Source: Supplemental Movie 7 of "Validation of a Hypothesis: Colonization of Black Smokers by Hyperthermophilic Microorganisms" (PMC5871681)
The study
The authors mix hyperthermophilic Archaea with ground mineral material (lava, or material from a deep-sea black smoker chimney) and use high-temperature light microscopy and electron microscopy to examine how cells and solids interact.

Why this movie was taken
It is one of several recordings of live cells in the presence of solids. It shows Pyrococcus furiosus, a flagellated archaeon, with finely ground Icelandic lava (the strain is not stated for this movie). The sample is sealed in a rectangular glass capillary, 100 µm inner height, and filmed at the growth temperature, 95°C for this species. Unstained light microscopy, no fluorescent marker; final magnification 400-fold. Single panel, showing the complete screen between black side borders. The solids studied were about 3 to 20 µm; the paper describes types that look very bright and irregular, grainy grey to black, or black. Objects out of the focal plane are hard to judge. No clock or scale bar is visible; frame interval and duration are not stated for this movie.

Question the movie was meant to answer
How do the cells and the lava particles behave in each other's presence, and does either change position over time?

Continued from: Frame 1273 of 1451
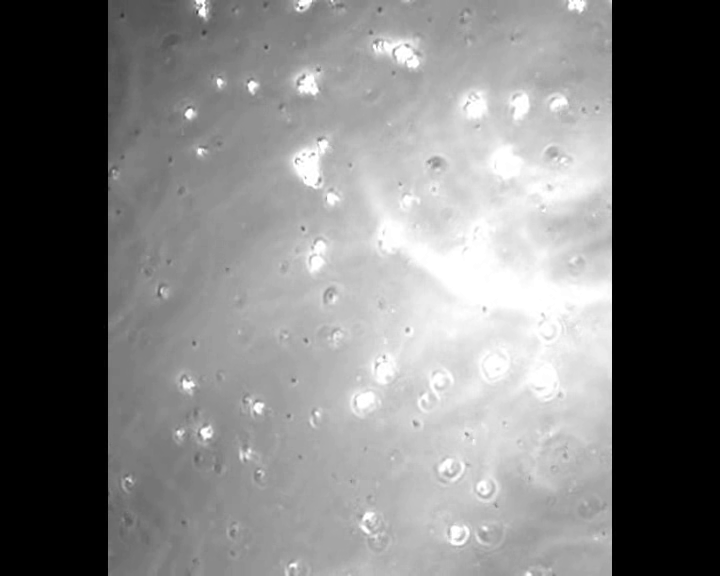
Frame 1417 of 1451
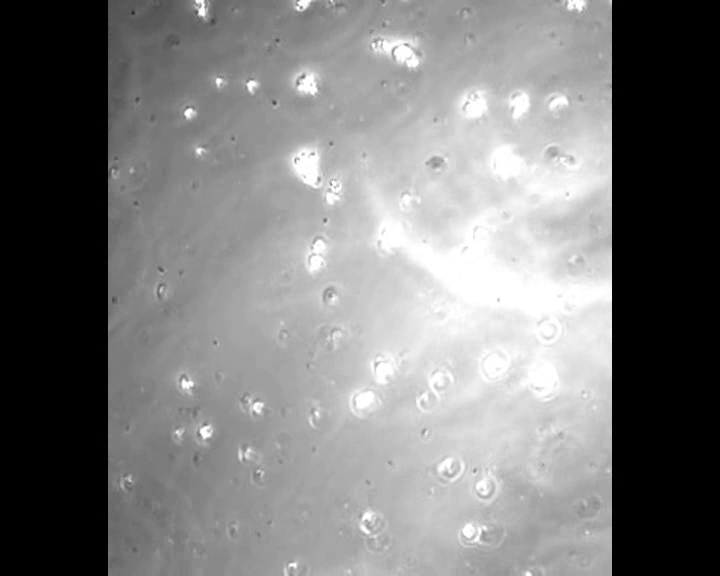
Something local is probably moving the loose row grain, because it crosses the shared drift at a steep angle and partly against it. It leaves the triangular grain's corner, travels at a fairly even pace along that grain's side for about four of its own widths, and ends against the small fixed grain near the tip, its profile turning grainy as if it rolled. Several well-separated probable cells meanwhile creep sideways together, covering less than half the distance. Unseen attached cells pulling with archaella could explain this, as could flow deflected along the large grain or rolling on the glass.

One probable cell appears just behind the grain early on, then jitters in place and is left behind, so it is neither attached nor the driver. Many others swim in short straight runs.

The far-cluster grain edges up to the second ringed grain over about the first third until their outlines meet, slips a little around its edge, and late on shifts onto it, about one width in all. The direction fits drift, while the stepwise approach looks more like rolling and catching. The dots on the triangular grain largely remain.

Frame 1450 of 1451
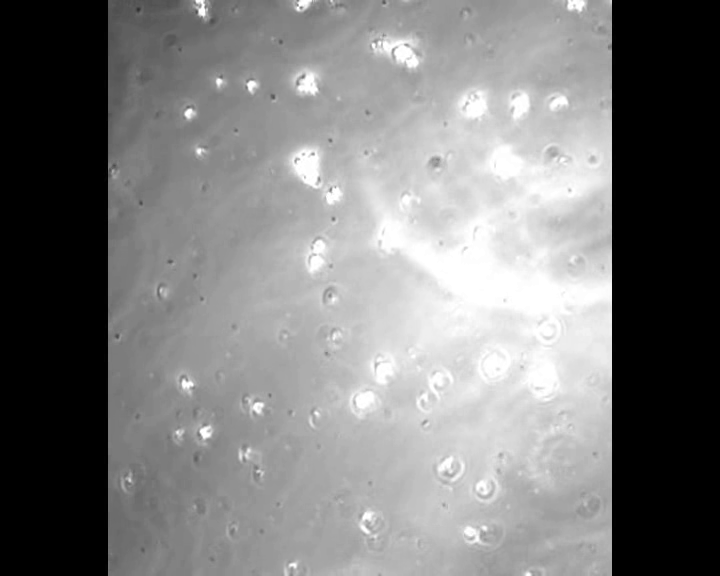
The loose row grain ends the movie merged with the small fixed grain near the triangular one's tip. It sits beside that grain through most of the interval, its profile alternating between grainy and ring-like as if turning, then closes the last fraction of its width late. Several probable cells, including one nearby, meanwhile creep about one to two body widths sideways or the other way, so drift does not explain this final step. Attached cells pulling with archaella, rolling or overlap in depth all remain possible; no driving cell is resolved.

One probable cell comes into view beside the fixed pair of grains and lingers without clear contact; another drifts toward a faint grain and stops short. A few others swim in straight runs. The far-cluster grain stays overlapping its ringed neighbour.

Overall, part of the population swims, some cells meet lava and a few stay at it for a long time before leaving or merging with its outline. Two loose grains move and repeatedly meet others while most stay put. The movie suggests local forces on top of weak drift, but proves neither cell-driven transport nor lasting adhesion; the motionless dots on the triangular grain are more likely mineral texture.

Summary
*Pyrococcus furiosus* is a coccus about 1 µm wide. In other work, its archaella drive swimming and also attach cells to surfaces and to each other [PMC4263178]. Here most probable cells jitter and creep with a slow drift in one oblique direction that lasts nearly the whole movie. About one tracked cell in six also makes a straight swimming run, far more than Brownian motion with this drift would give. Runs go in all directions, mostly at 0.3 to 0.6 body lengths per frame.

Some cells meet lava. One swims to the row grain and merges with its edge near frame 70; two reach the triangular grain near 200–240, and a cell stays at its corner until about 610 while another leaves near 520. Most lava grains hold position from frame 1 to 1450. Two small ones travel far. The row grain leaves its partner, passes fixed neighbours around 778–901, touches the triangular grain around 1084–1156 and again at 1273, and merges in outline with the small grain near its tip by 1450. The far-cluster grain enters at the edge near frame 100, crosses the field, pauses at one ringed grain around 901–982 and ends against a second. No clock is shown, so times are frame numbers.

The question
The movie answers partly. Both cells and lava change position. Cells swim, drift and meet lava; most contacts are brief, but a few last tens to hundreds of frames. The corner cell on the triangular grain varied by about a body width while free cells drifted several, so it was held, by archaella or by the drift pressing it there. Two small grains move many times their own width while most stay fixed (compare frames 1, 433, 853, 1084 and 1450). Both end displaced against the cells' drift on one axis, and keep moving when that drift nearly stalls (781–840). This favours a local force, yet cell-driven transport is not shown, because flow at the grains' depth and rolling could look similar. The dots on the triangular grain never move, so they are more likely mineral texture than cells.

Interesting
First, the two loose grains wander more than the free cells. With drift removed, their mean squared displacement over 75 frames is two to nearly three times the typical cell's, although they are almost three times as wide and should diffuse less. Attached, working cells would explain this; uneven flow would too. I am moderately sure of the difference, with only two grains, and unsure of the cause. Killed cells at 95°C, cells lacking archaella, and tracer beads at the same depth would separate these.

Second, the row grain is met by a swimming cell near frame 70 and by another cell near 940, but it was already moving before both. Either may have joined rather than driven it. My confidence in adhesion is low to moderate, since each cell was lost against the bright grain. Labelled cells filmed through contact would test it.

Third, lasting contact is rare and no obvious build-up appears on lava. Settling may be slow, reversible or dependent on cell state, or cells on bright grains may be hidden. Counting labelled attached cells over hours, across growth phases and minerals, would test this.

